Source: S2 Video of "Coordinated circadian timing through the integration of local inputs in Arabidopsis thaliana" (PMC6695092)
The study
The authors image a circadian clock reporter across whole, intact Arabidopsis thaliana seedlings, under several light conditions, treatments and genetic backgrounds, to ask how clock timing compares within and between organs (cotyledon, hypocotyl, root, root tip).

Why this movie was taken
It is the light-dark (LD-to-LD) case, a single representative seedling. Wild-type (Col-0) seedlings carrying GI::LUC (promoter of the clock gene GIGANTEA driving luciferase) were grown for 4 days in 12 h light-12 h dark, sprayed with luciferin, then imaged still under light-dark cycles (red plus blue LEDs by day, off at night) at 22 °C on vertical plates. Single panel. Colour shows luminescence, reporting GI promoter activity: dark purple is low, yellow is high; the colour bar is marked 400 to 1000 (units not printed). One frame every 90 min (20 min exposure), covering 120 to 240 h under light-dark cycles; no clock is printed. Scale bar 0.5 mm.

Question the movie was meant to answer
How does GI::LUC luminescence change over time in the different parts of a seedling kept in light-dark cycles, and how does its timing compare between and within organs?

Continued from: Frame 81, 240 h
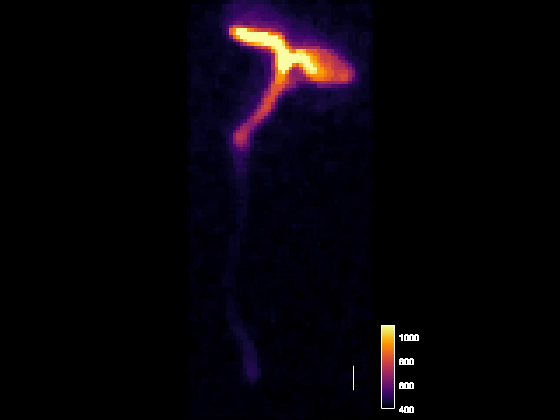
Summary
Arabidopsis cells each run a feedback clock that light resets daily. In other work, GI is repressed by CCA1/LHY around dawn, peaks late in the day and is shut down by the evening complex. GI::LUC reports this with a lag set by luciferase loss.

This seedling ran five GI waves about 24 h apart. Readable regions were mostly dimmest at 144, 168, 192 and 216 h, and still dimming at 240 h. A faint field-wide glow returned within 1.5 h of each of these troughs, which supports them as dawn. Each wave rose through the day, often in two stages, with a brief pause or dip in the shoot about 4.5 h after dawn. The lower cotyledon peaked near 129, 153, 177, 201 and 225-226 h, and the middle root near 131, 155, 178, 202 and 226 h. Decline often began before presumed dusk, so clock repression probably starts it; darkness then steepens it. On the first night the cotyledons paused or rebounded briefly (135-140 h). Output weakened over days in the root, lower cotyledon and hypocotyl, probably from luciferin depletion; the other cotyledon's bright outline did not shrink.

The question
The movie answers this partly. All readable regions cycle with a common period of about 24 h and no growing drift between organs, as expected under a shared light-dark cycle. In other work under constant light, waves instead travel up and down the root [PMC5988422].

Small offsets remain. The lower cotyledon led the middle root by about 1.5-2 h in the second cycle and 1 h in the third, but by less than one sampling interval in the fourth and fifth. The other cotyledon's outline peaked about 1 h after the lower cotyledon, so timing may differ between cotyledons. The hypocotyl base rose before the upper part (198, 222 h).

The root looks bright first at both ends, but this is mostly amplitude along its readable length. When each region is scaled to its own rise, the uppermost root is not ahead of the middle in the last three cycles (half-rise about 6.5-7 h after dawn, against 5-7 h). The tip crosses a given level first, yet falls last, and its bright zone is longest at about the time the mature root crests. Saturation hides the true peaks of the tip, hypocotyl and main cotyledons, so a phase lead at the tip is neither shown nor excluded. One seedling cannot establish generality, nor can this movie alone show what causes the offsets.

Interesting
1. The upper and middle hypocotyl brighten after presumed dawn, dim, then rise again about 8 h into the day (192-201 and 216-225 h), while the base climbs; one cotyledon shows a similar brief bump. Neighbouring cells may weigh acute light input and clock control differently. The pattern is fairly sure, its cause uncertain. Test by omitting or shifting one dawn, with a constitutive LUC control for substrate and delayed-fluorescence effects.

2. The lower cotyledon and mature root move closer in time over five days, mainly because the mature root's peak comes earlier. The two organs' clocks could be settling into the cycle, or fading reporter could distort the peaks; confidence is moderate. Test with unsaturated imaging, replenished luciferin and phase fitting in many seedlings.

3. The root tip advances only about 0.5 mm in five days, roughly half of it on the first, yet keeps cycling. Rhythm may therefore not need rapid growth. Meanwhile one cotyledon swings outward by about 30 degrees between 144 and 240 h, which could change how its signal is seen. Slow growth is clear; sugar shortage, luciferin or imaging stress are guesses. Test with sucrose, unsprayed controls and cell-division markers.

